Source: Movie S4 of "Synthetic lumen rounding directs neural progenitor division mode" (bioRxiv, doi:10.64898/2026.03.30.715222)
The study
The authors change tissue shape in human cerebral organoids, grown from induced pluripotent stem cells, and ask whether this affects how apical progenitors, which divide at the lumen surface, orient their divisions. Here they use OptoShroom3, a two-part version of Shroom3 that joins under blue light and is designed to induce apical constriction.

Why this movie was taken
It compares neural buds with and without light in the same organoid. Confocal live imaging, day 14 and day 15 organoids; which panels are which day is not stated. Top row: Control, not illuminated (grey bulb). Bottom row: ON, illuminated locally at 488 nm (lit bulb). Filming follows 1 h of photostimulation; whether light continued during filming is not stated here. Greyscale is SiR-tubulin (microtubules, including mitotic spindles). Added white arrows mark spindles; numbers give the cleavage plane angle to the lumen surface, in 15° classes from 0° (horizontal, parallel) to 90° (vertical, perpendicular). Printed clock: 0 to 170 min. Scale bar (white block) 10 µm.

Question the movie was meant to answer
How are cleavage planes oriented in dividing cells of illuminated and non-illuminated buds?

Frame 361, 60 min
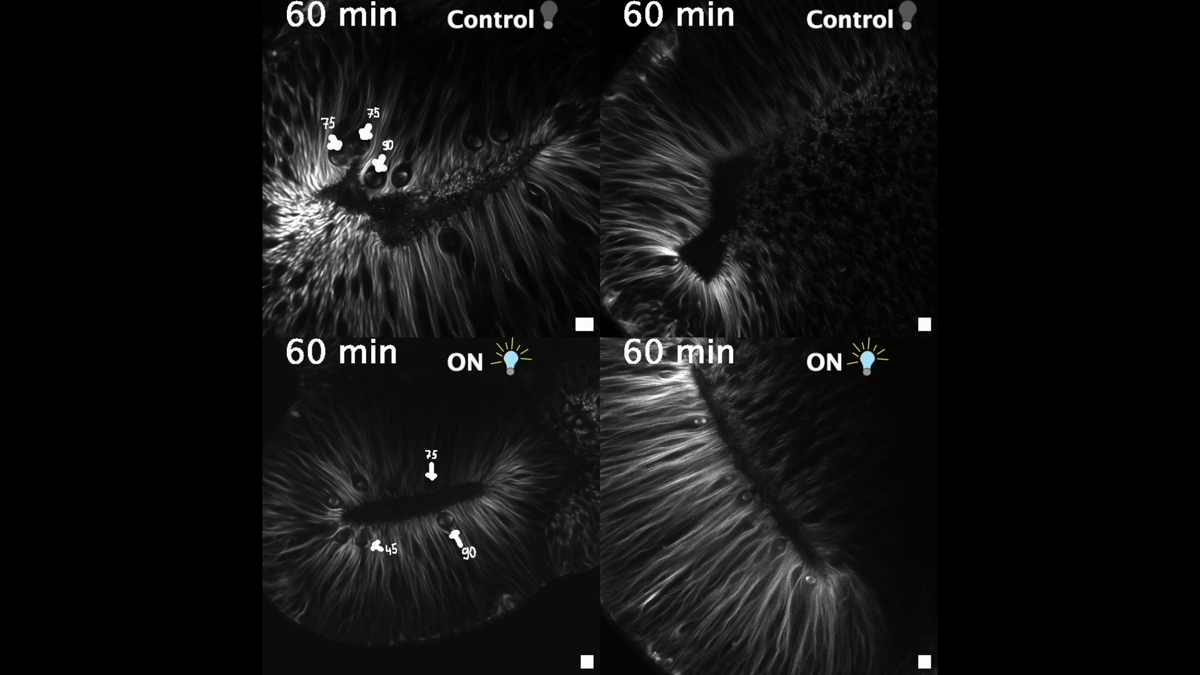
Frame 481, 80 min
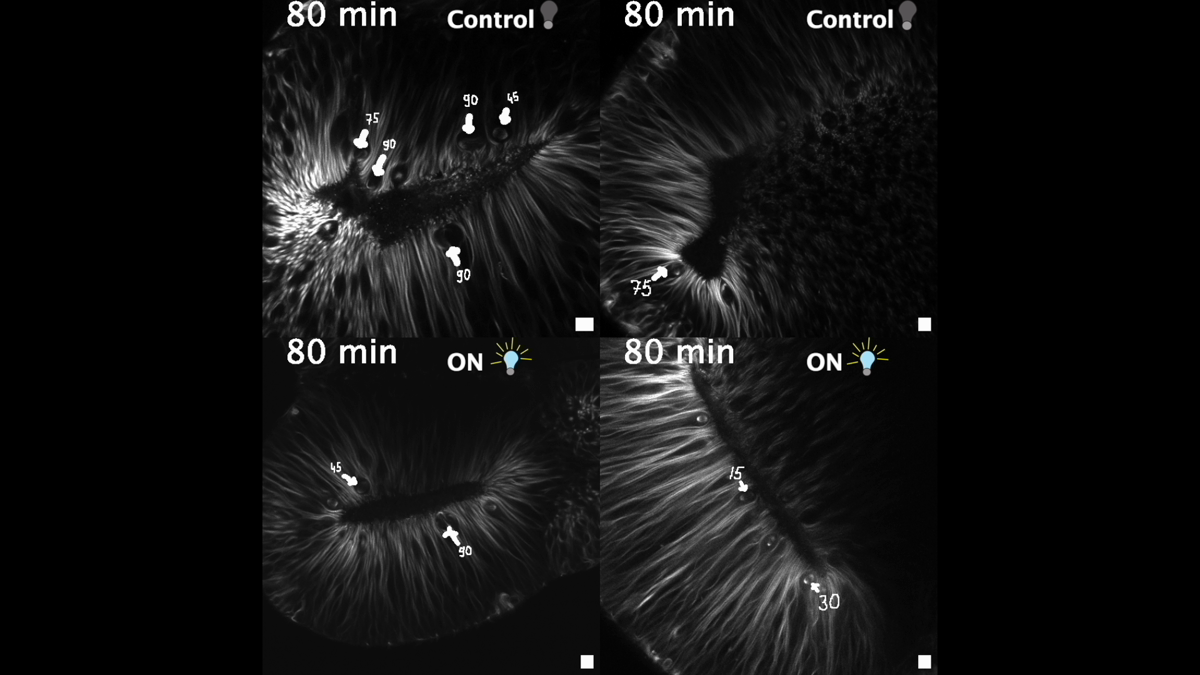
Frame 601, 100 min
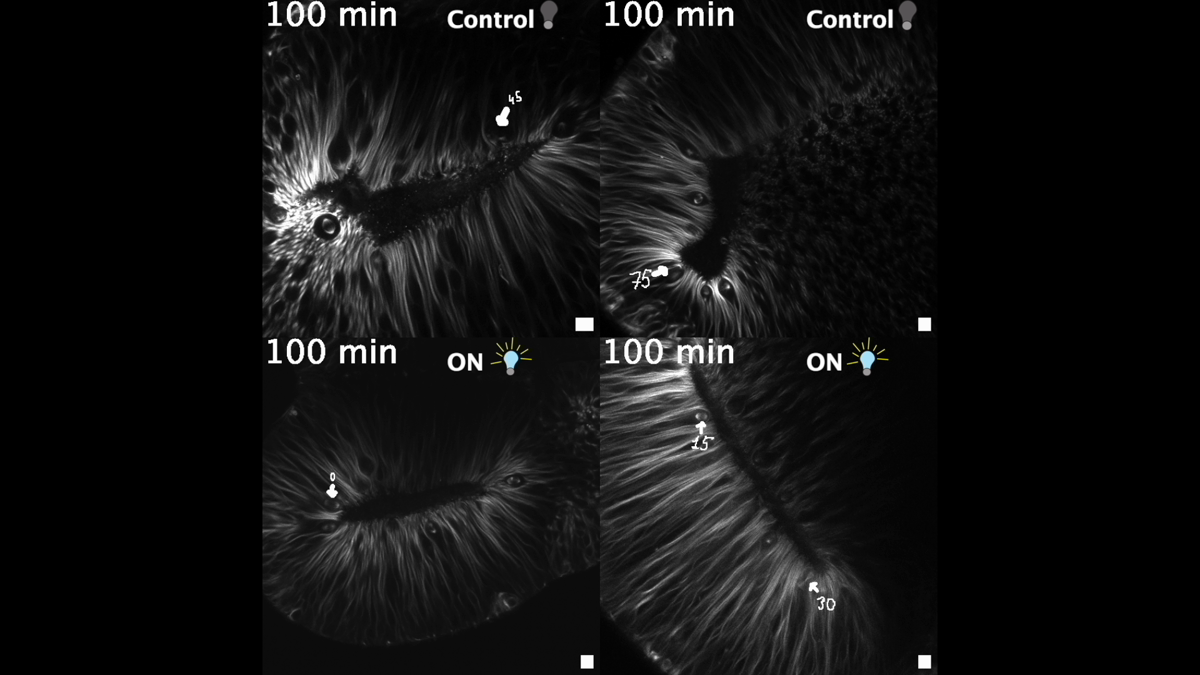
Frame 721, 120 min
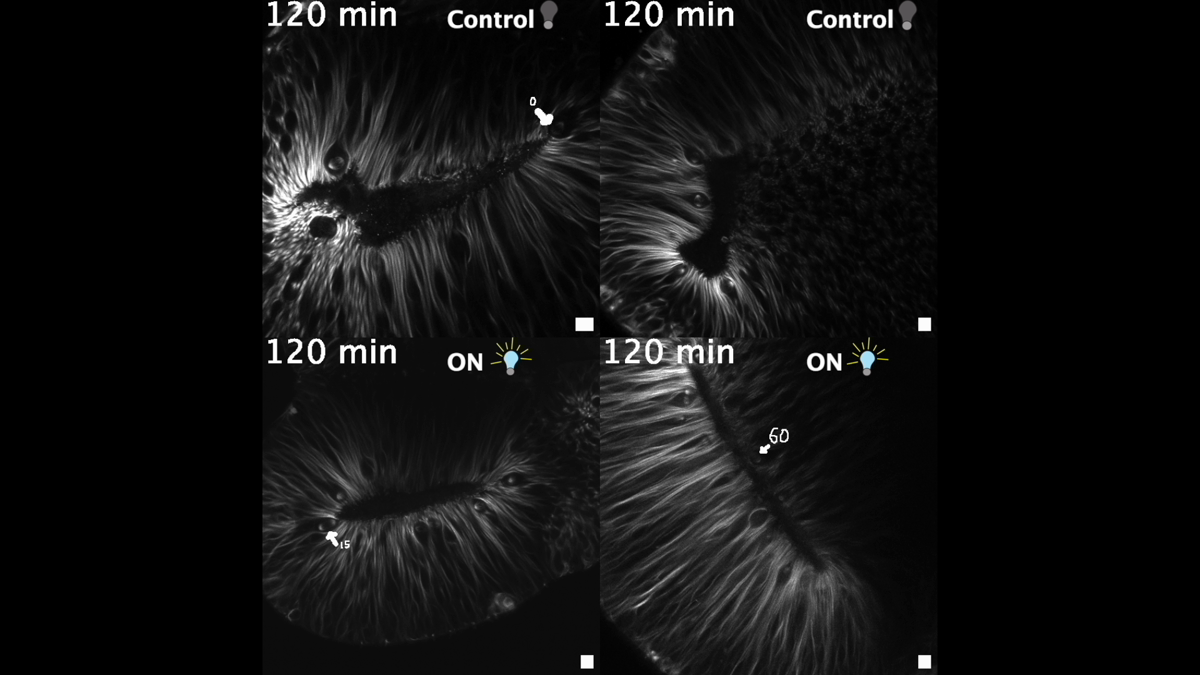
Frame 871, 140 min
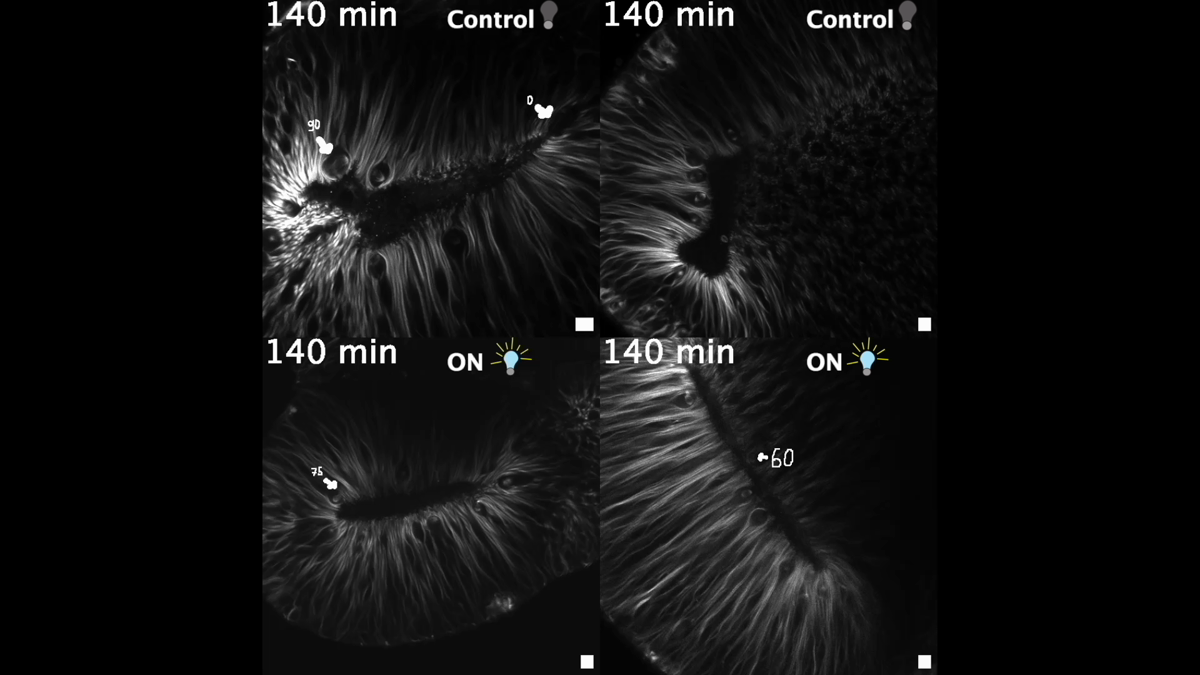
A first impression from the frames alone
Some low-angle spindles may turn toward the radial axis late, rather than form tilted. Seen: if identity is kept, the pole axis of the later 30° cell swings by roughly 60° between 60 and 70 min and then holds. In the later 0° cell, tubulin masses lie across the radial direction at 150 min and the cell is stretched radially at 160. Inference: spindles may first lie in the planar direction and lose it before anaphase, pointing to failed cortical holding rather than misplaced centrosomes. With 10 min sampling, a replaced cell or an out-of-plane spindle could mimic rotation.

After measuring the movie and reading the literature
Some rounded-bud spindles turn upright before dividing
In human brain organoids with Shroom3-rounded lumens, 3 of 9 readable cells that ended up dividing along the tissue's thickness first carried a spindle lying nearer the surface plane and turned it before dividing, but most did not, and spindles in unlit buds turned just as far.

What cannot be tested comes first. The movies show one plane every 10 min with microtubules only, so neither true 3D rotation nor its cause can be measured, and no Control cell with a low final angle had a readable history.

Apical progenitors usually lay their spindle in the plane of the lumen surface. The source paper reports that Shroom3-driven rounding shifts final cleavage toward horizontal, meaning upright spindles. The first reader asked whether such spindles start planar and turn.

For one of the two cells named, the turn is there in projection. The 30° cell in the second lit bud has two poles from 50 to 90 min; its axis swings 55° between 60 and 70 min and then stays within 8° until anaphase. The midpoint moves about 1 px, neighbouring tissue 0.2 px, and a central spindle later lies on the new axis. Some of the swing may be tilt; with tilt sign kept, 28-57° of true turning is still needed for the lengths tried. The second named cell does not support the idea: near radial at 130 min, faint and planar-looking at 150, unreadable afterwards.

Counting all low-angle lit or ON cells that I could read in S4 and S2, 3 of 9 turned toward radial, 5 held and 1 turned away. The clearest turner is in S2, from 67 to 9° off radial in 30 min at full projected length; another S2 turner passes through an end-on view, so tilt contributes. The clearest holder, in the same lit bud as the 30° cell, stays within 12° of radial for 50 min.

Control spindles swing as far: 4 of 6 measured moved by about 50° or more, or close to it (44°), three of them into the plane. Because ON cells were chosen for low final angles and the Control cells mostly were not, the opposite directions say little. The fibre reference also disagrees with the authors' label by about 40° in one Control cell, so I rely on image-axis swings.

My reading is ordinary prometaphase-metaphase rotation, seen in a minority of low-angle cells. Failed cortical holding versus misplaced centrosomes is untested.

The paper plots end-point angles only (Fig. 3; Fig. S5; text); S4 and Figs 1-2 were not opened. Its movie labels are final angles, drawn while the spindle is still turning. Spindle rotation and its link to weak anchoring are already published for human organoid progenitors (PMC12179144; also PMC5110243). What remains is a new case of a known kind. A useful next step is re-scoring every recording from nuclear envelope breakdown in 3D, blinded, in lit and unlit buds.

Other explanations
1. Out-of-plane rocking seen in 2D, about 20% as the main cause. For: single plane as shown, unequal pole brightness (229/147, 237/103), projected length 5.5-5.8 µm against 9.4 µm at anaphase; the S2 15° cell looks end-on at 30 min. Against: with tilt sign kept, the 30° cell still needs a 28-57° 3D turn at the lengths tried; the S2 0° cell keeps 23-25 px.
2. Two cells linked by mistake, about 5% for the 30° cell: midpoint continuity and low drift speak against it, and the neighbouring mitotic cell is separately visible at 50 min. Not excluded, nor is defocus, for the 0° cell at 150-160 min.
3. Light-induced failure of cortical holding, under 10% as something shown here: Control cells swing as far and most low-angle cells do not swing.
4. SiR-tubulin prolonging mitosis and adding rotation (established knowledge that it stabilises microtubules), about 15% as a contributor: some mitoses last 40-60 min; the same dye is in Control.
5. Ambiguous radial direction at lumen tips: shifts absolute angles by 10-20° or more, not the 55° image swing.

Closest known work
Nearest, passages opened: PMC12179144: GFP-tubulin human cerebral organoid slices at 5 min; a Smoothened agonist raises spindle rotation, prolongs mitosis and raises the spindle angle, read as weaker astral anchoring. Same: rotation in human organoid apical progenitors tied to final angle and anchoring. Differs: Hedgehog, not Shroom3 or shape. What is left as new: only that such turns occur in some Shroom3-rounded buds.
PMC5110243 (passages opened): metaphase plates tracked at 1.1 min in human fetal cortex and organoids up to anaphase, with a range per cell. Differs: no shape change.
PMC4958339 (passages opened): fly wing disc spindle angles start nearly random and vary widely before anaphase. Differs: tissue and species.
Abstract openings only: PMC4112548 (astral subsets limit orientation variability in mouse cortex), PMC6959978 (skin divisions reorient in telophase), PMC12871468 (reoriented divisions give basal progenitors). One search on Shroom3 and spindle orientation gave no paper on the pair in the openings shown.

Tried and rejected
Drift for the 30° swing: 0.2 px, rejected. Cell replacement: rejected for the 30° cell on continuity. Arrow hiding the right pole at 70 min: rejected, the 80-100 min axis, anaphase and central spindle agree. The 0° cell as a second example: rejected. 'Turning is the rule for low-angle cells': rejected, 3 of 9. 'Rotation is specific to light': rejected by Control cells, which also serve as positive controls for the measure. A contrast in turning direction between ON and Control: dropped as evidence, because cells were chosen by readability and final angle. First crop of the upper 15° cell missed it and was redone. Poles were picked by eye and refined, unblinded; no statistical test was run.

